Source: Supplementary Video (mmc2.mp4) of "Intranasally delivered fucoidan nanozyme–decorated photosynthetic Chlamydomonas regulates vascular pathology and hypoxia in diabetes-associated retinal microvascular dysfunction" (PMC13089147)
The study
The authors combine the live, photosynthetic, swimming green alga Chlamydomonas ("CHL") with nanoparticles made of fucoidan, protamine and the conducting polymer PEDOT ("Pro-Fu-PEDOT-NZs"), intending to deliver the hybrid through the nose to treat diabetic eye disease in mice.

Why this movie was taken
It is part of choosing how much nanoparticle to mix with the algae. Live algae (10^5 cells/mL) were stirred with nanoparticles in water at pH 7.4 and viewed under a light microscope; no fluorescent marker is described for this test. Six panels play side by side. Top row: CHL (algae alone), 1:1.2, 1:1.6. Bottom row: 1:2, 1:2.4, 1:2.8. In each ratio the first number (green) is algae and the second (blue) is nanoparticles, so nanoparticle amount rises from 1:1.2 to 1:2.8; the text appears to give the second number in mg. A yellow star is printed beside 1:1.2. No scale bar, clock or frame interval is given, and playback speed relative to real time is not known.

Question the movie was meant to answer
How do the algae move in each mixture, and does their movement differ with the amount of nanoparticles?

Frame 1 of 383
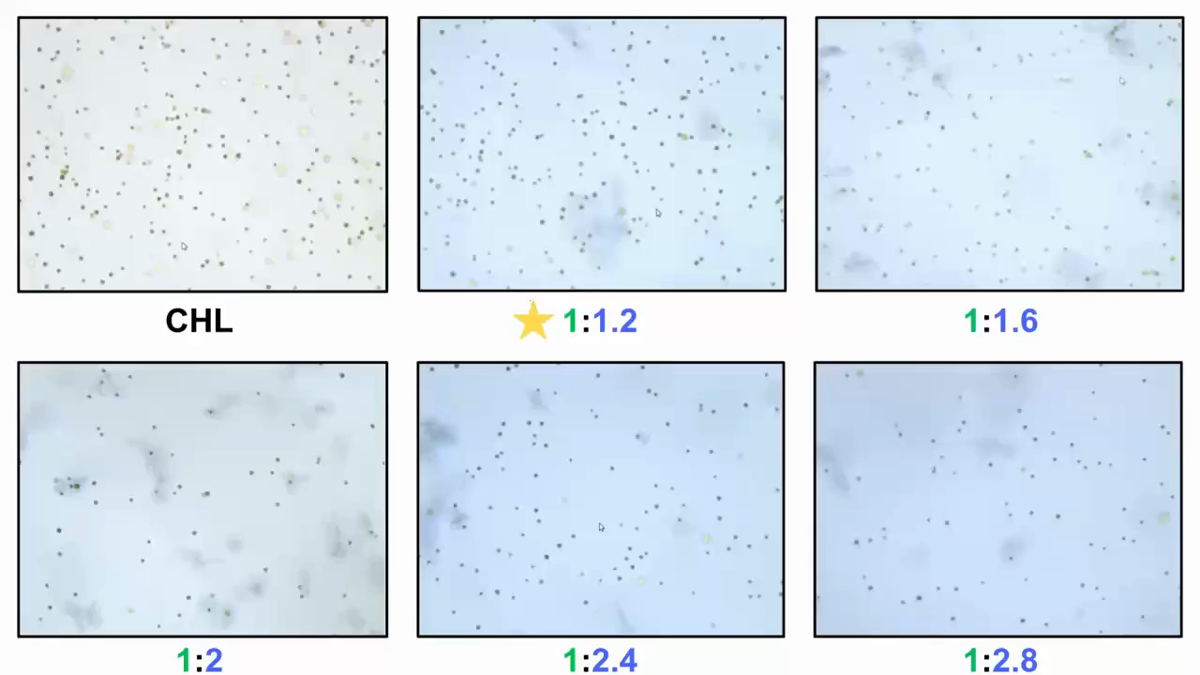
Chlamydomonas is a single-celled green alga, about 10 µm across, that swims by beating two anterior flagella in a breaststroke, powered by ATP-driven dynein. Its chloroplast supplies energy, and its eyespot helps it steer by light. At this scale drag dominates, so a cell stops almost as soon as its flagella stop. The cell wall is glycoprotein-rich and usually negatively charged, so the protamine in the nanoparticles, being strongly cationic, probably helps them stick. The test is whether loading leaves the flagella free to beat, or whether added drag, clumping or toxicity slows the cells.

At the start, the algae alone are mostly dispersed single cells, with a few close groups; sharp cells and pale, blurred ones show that they occupy several depths. Every mixture also contains diffuse, smoky patches absent from the control, most likely aggregates of light-absorbing PEDOT particles, since single nanoparticles would be too small to resolve. At 1:2 several cells lie on or beside these patches, which could mean capture or just overlap in depth. Fewer distinct cells appear in the higher-dose fields than in the control or 1:1.2, but sampling, focus or aggregation could explain that. Flagella are not resolved, and one frame cannot show which cells are swimming.

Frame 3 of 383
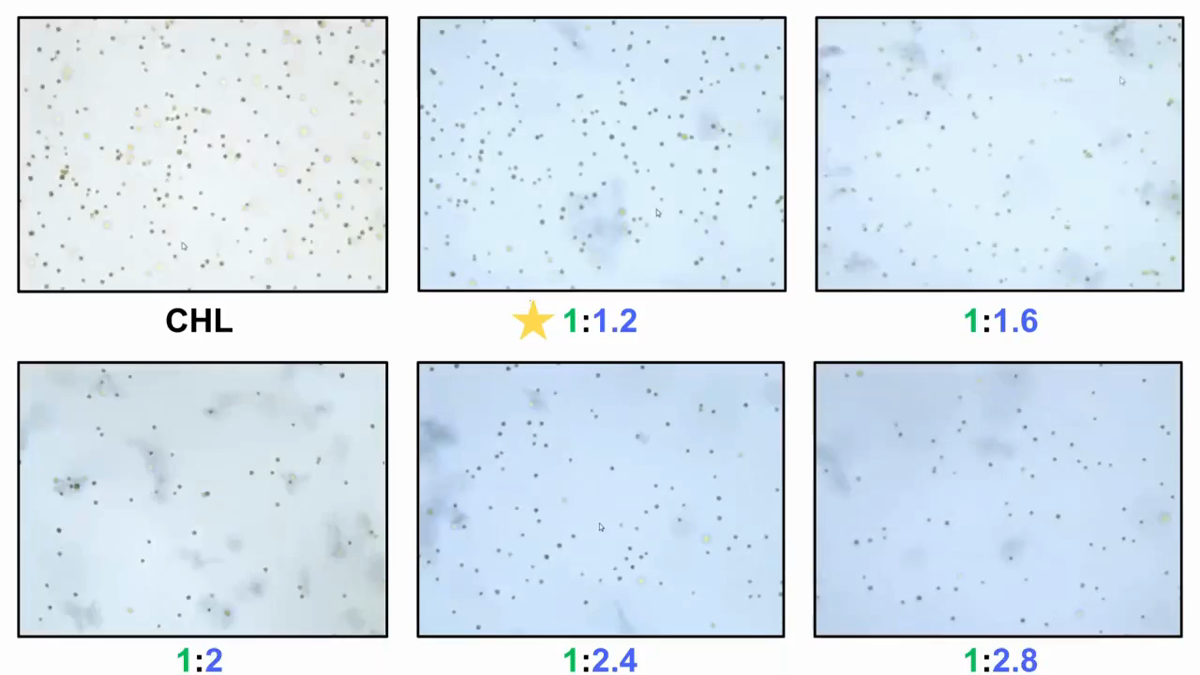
Nothing can yet be learned about which algae are swimming, because all six panels repeat a single picture over these two frame steps. Cells keep their positions in the algae alone as well as in every mixture, and the pale cells that seem to sharpen or appear do so only as the compressed picture clears. The stillness therefore says nothing about flagella, settling or nanoparticle loading.

In other work, bare Chlamydomonas swims at roughly 100 µm per second, about ten body lengths (PMC7435244), and cells given a cationic chitosan-nanoparticle coat swim at about half that speed. Swimmers should therefore be obvious once fresh pictures arrive, and even a coated cell should move visibly if its flagella still beat.

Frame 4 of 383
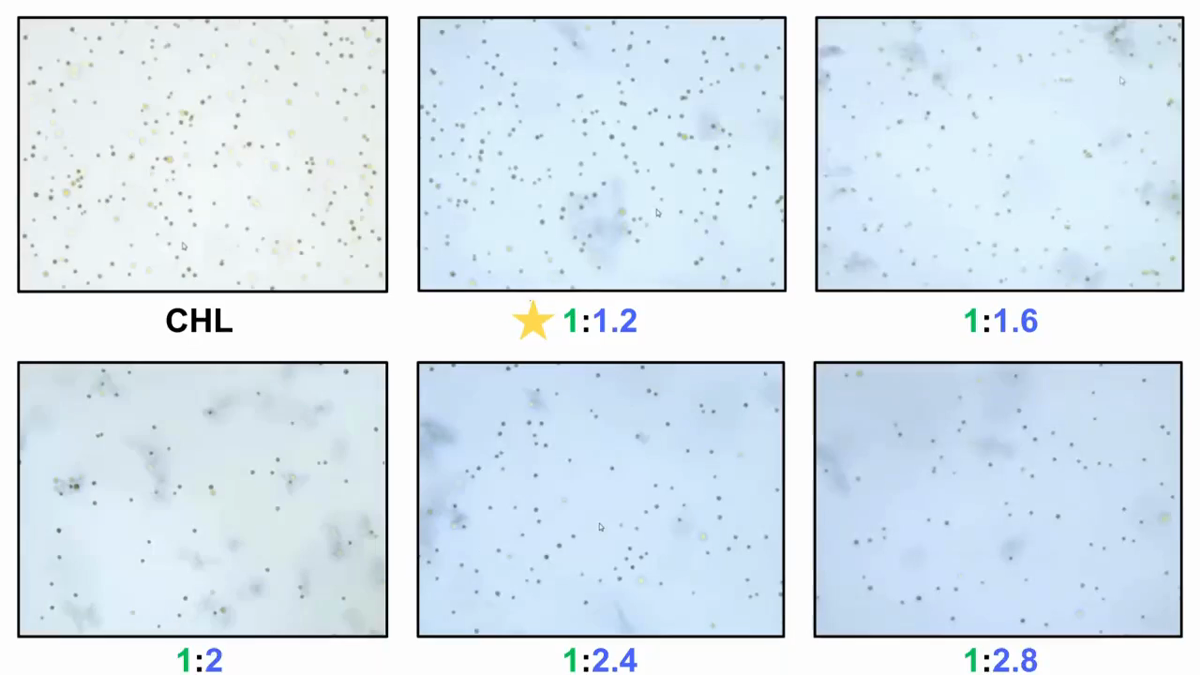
The algae alone have rearranged across their whole field in one frame step, as expected if many healthy cells are swimming independently. The old groupings have dissolved, new ones have formed, and the pattern has not shifted as a block, which argues against simple drift. Pale, defocused cells are redistributed too, as would happen if cells swim between depths. But cells cannot be matched one to one, and so abrupt a change right after repeated pictures suggests that the control footage updates in steps or is spliced, so speed cannot be read from this jump.

At 1:2, a few cells also change position, and one close pair reorients, while the nanoparticle aggregates and other cells stay put. That selective difference probably reflects swimming by cells that are still free. The 1:2.4 panel has a new picture too, and there most cells keep their places while a few shift, so many of its cells may truly be still. The other three mixtures still show the opening picture and cannot be judged.

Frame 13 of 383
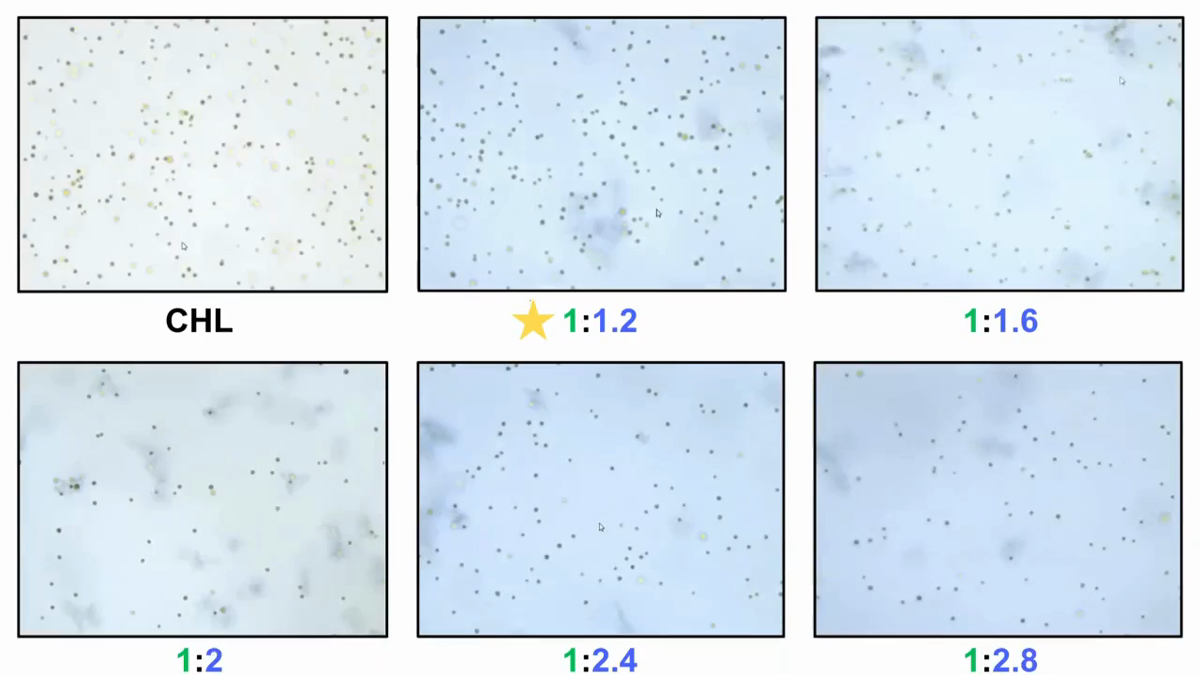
The algae cannot be judged over these nine frame steps, because five of the six panels, the control included, simply repeat one picture. Only 1:1.2 is refreshed, in the last frame. There nearly every sharp cell keeps its place and its neighbours, including those beside the aggregates. A faint, pale ring that emerges at 1:1.2 could be a cell entering from another depth, but the clearer new picture could also just reveal it.

The stillness in the control is thus a held image and says nothing against flagella beating between pictures. It does show that the footage advances in steps, so the earlier rearrangement could gather more swimming time than one frame, or be a splice. No dose effect on flagellar beating can be inferred yet.

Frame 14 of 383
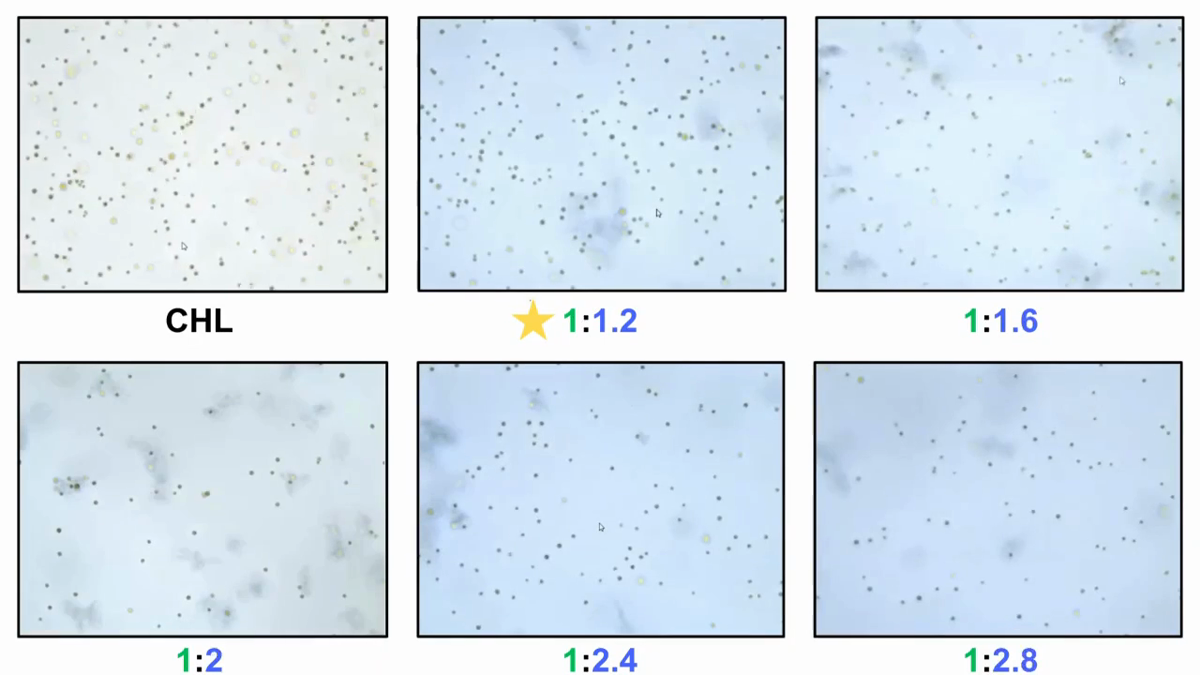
The algae alone are shifting individually, probably by flagellar beating. Many control cells can be matched this time: most move about a body length or less, in different directions, and one trio changes shape, so neither a cut nor shared drift fits. The panel last changed ten frames ago, so its footage is updated in steps and the stillness between jumps is held images. That restores my swimming interpretation for the control.

At 1:2 and 1:2.4 the cells that had shifted at frame 4 are back where they began, so this panel pair returns to its opening picture. The outward and return jumps, including the turning of close pairs, must come from pictures shown out of sequence rather than from cells swimming out and back. Some free cells do differ between the two pictures, while those on aggregates do not, so selective movement at 1:2 is still likely.

All the other mixtures have now been refreshed since the start as well. Their sharp cells mostly hold position and only a few shift, so many of these cells are probably stationary, through sticking, settling or stopped flagella.

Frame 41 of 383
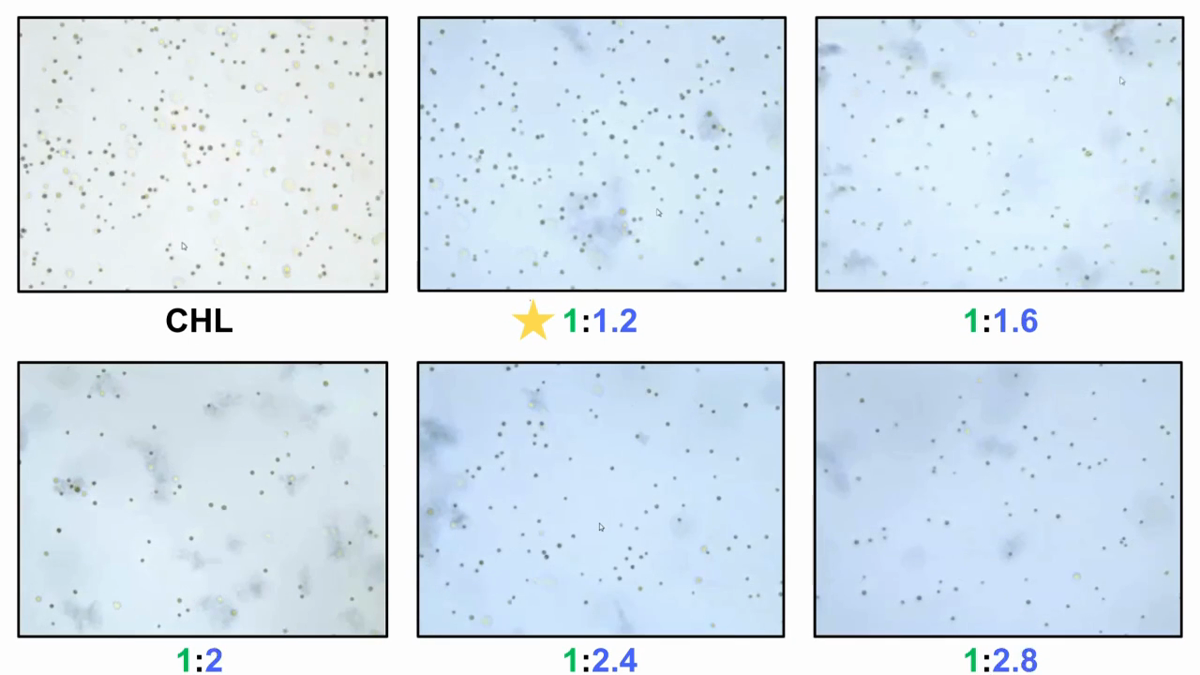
The algae alone are redistributing throughout the field, as freely swimming cells should. Between pictures a typical cell advances about half a body length along a fairly straight course, and neighbours head in unrelated directions, so flagella rather than shared flow must be carrying them. By frame 20 they stand exactly as in the opening picture, so that picture was shown out of sequence and the jump at frame 4 was a splice, not a burst of swimming.

At 1:2, one free cell travels about five body lengths inward, becomes paler as it leaves focus, then partly doubles back. Such a turning path fits self-propulsion, especially as the aggregates and most cells on them stay put. At 1:1.2 a few cells cover up to six body lengths among fixed neighbours.

At 1:1.6, 1:2.4 and 1:2.8, most sharp cells also hold position while a few follow similar paths. All panels are refreshed about equally often, so this stillness is real for many cells. Protamine could be sticking them to glass, or loading or stress could be stopping their flagella. Yet 1:2 has a larger share of movers, so no smooth dose effect is established.

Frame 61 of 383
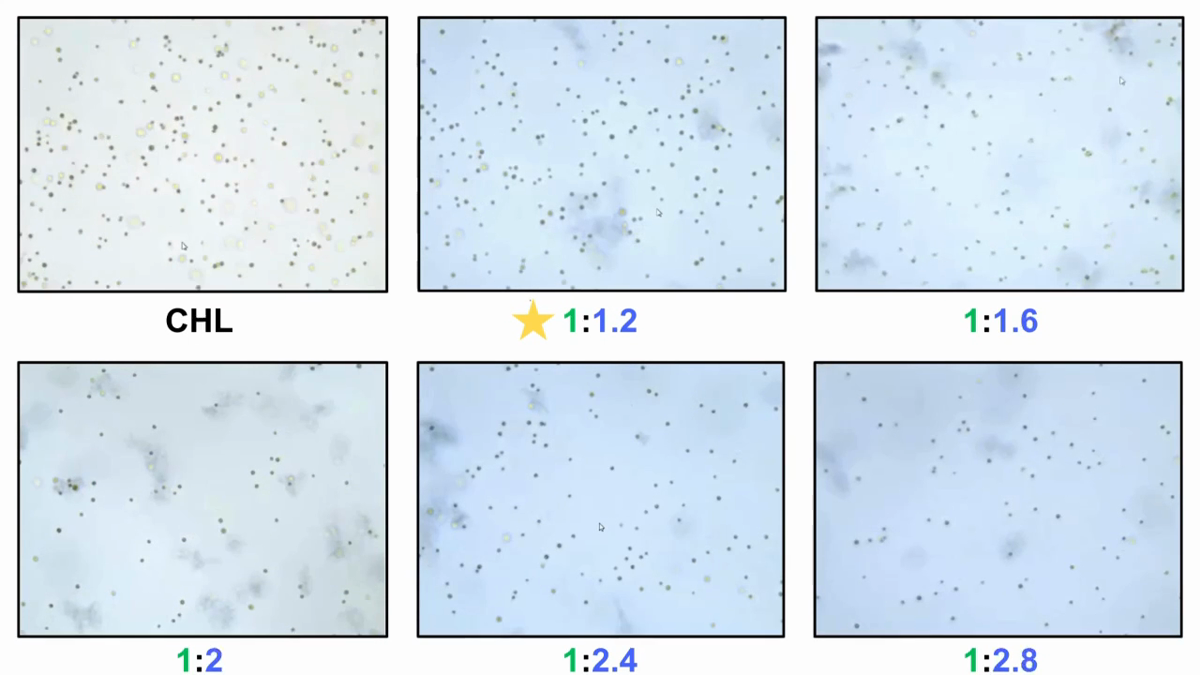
The algae alone keep mixing through the field, probably because flagella carry many cells independently and between depths. The central cluster disperses over successive updates, while more pale, bright-centred cells appear, as expected when cells leave the focal plane. The spread of changes in many directions still fits swimming better than shared flow.

At 1:2, free cells near the middle regroup into new close pairs, while most cells on the aggregates remain in place. This continuing contrast supports local capture by protamine-rich clumps rather than uniform loss of flagellar function, although the captured cells could also be inactive.

Swimming also survives in a minority of cells in the other mixtures. At 1:1.6 most sharp cells are fixed, but two follow smooth paths of about five to six body lengths; at 1:2.4 three cells cover about seven body lengths, and at 1:2.8 one does. At 1:1.2, many sharp cells keep their neighbours while some swim four or five body lengths. Each mixture therefore seems to hold two populations, stationary and swimming, with the larger swimming share at 1:2, which argues against a simple dose trend.

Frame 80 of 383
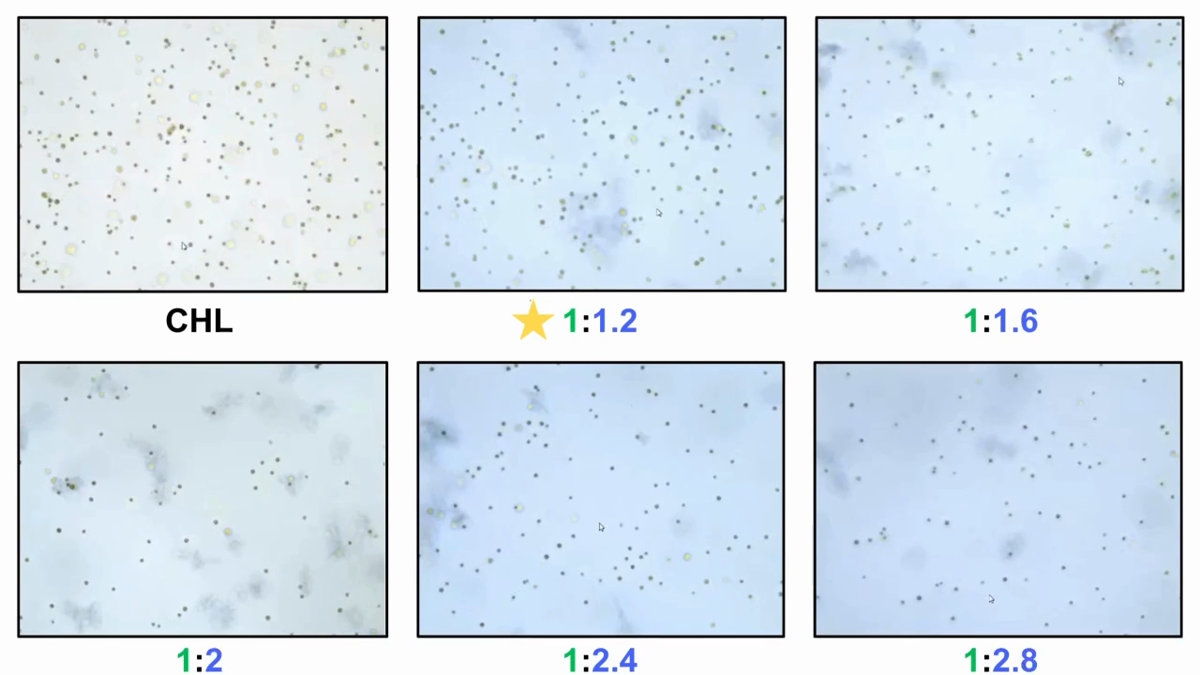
The algae alone keep reshuffling. A compact group gathers near the middle of the field and persists over several updates while its neighbours rearrange around it. Independent swimmers could be meeting there, or briefly adhering, but cells at different depths could also just overlap. Since no nanoparticles are present, close grouping alone is not evidence of particle-driven clumping.

At 1:2, free cells regroup right of centre into a looser cluster, and a cell of the close pair near the middle turns pale, probably because it is changing depth. Cells on the aggregates mostly stay, which again fits local capture.

At 1:1.2 some cells swim up to six body lengths among many stationary ones. At 1:1.6, 1:2.4 and 1:2.8 most cells hold position too, but in each a few sharp cells travel about four or five body lengths. A pointer appears in the 1:2.8 recording, confirming that its footage is advancing, so its many fixed cells are truly still, whether through adhesion, settling or flagellar arrest, while a few others still swim.

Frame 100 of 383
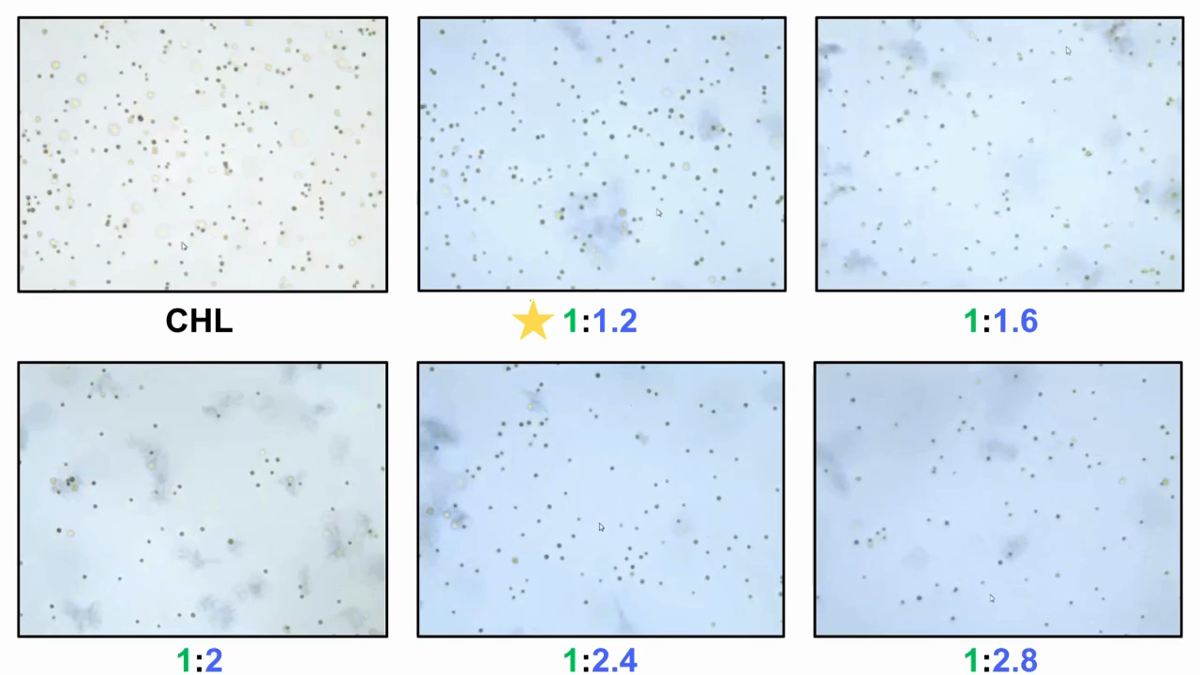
The algae alone keep mixing, but the central group they formed earlier now loosens. It holds together through the first half of the interval and then spreads as its neighbours rearrange. That favours temporary encounters or overlap over lasting adhesion. A few pale, defocused cells stay nearly in place meanwhile, so not every control cell swims fast.

At 1:1.6 the pointer has moved while most sharp cells keep their spacing, which confirms that this footage is advancing and that many cells are stuck, settled or not beating effectively. A few there nevertheless swim, two of them covering about five body lengths past fixed neighbours. At 1:2 free cells still regroup near the middle and right of centre, while most of those on aggregates remain, so doses still do not rank simply.

Motility also survives at the highest doses: single cells travel about five body lengths at 1:2.4 and 1:2.8, and pale cells turn over as others change depth, amid mostly stationary neighbours. At 1:1.2 a bright-centred cell appears beside the large aggregate, which could be contact or overlap in depth.

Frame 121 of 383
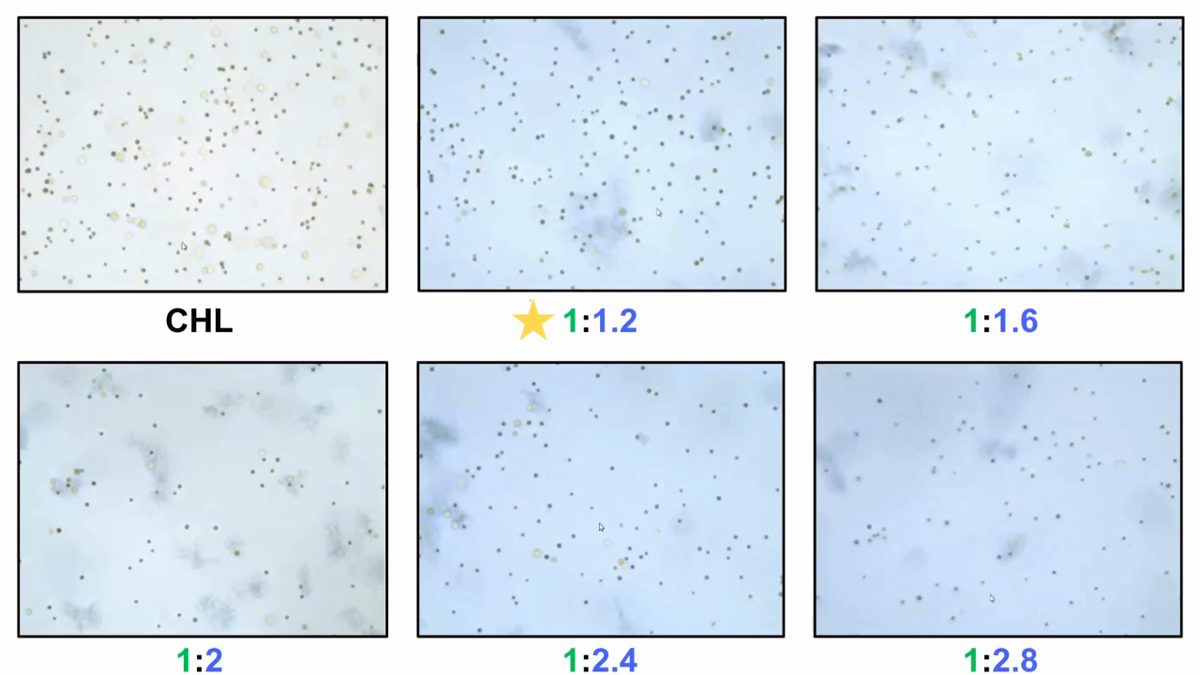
Motility at 1:2.4 looks better preserved than the mostly fixed cells suggested: late in the interval several pale, bright-centred cells appear, some near the group beside the upper aggregate and others below the middle of the field, and one sharp cell swims about six body lengths. Sharp neighbours hold position, so refocusing of the whole field is unlikely; the pale cells are probably swimmers arriving from another depth. The population there seems split between stationary and swimming cells, perhaps because particle loading or adhesion is uneven.

At 1:2.8 a small group near one edge rearranges and one sharp cell travels about six body lengths, so directed swimming persists even at the highest dose. At 1:1.6 most sharp cells stay fixed, but two swim five or six body lengths. At 1:2 free cells regroup, and the cells clustered on one aggregate look less compact, so capture may leave them some freedom to move.

The algae alone keep reshuffling throughout. At 1:1.2 the bright-centred appearance beside the large aggregate fades, which favours passing overlap or brief contact over firm capture.

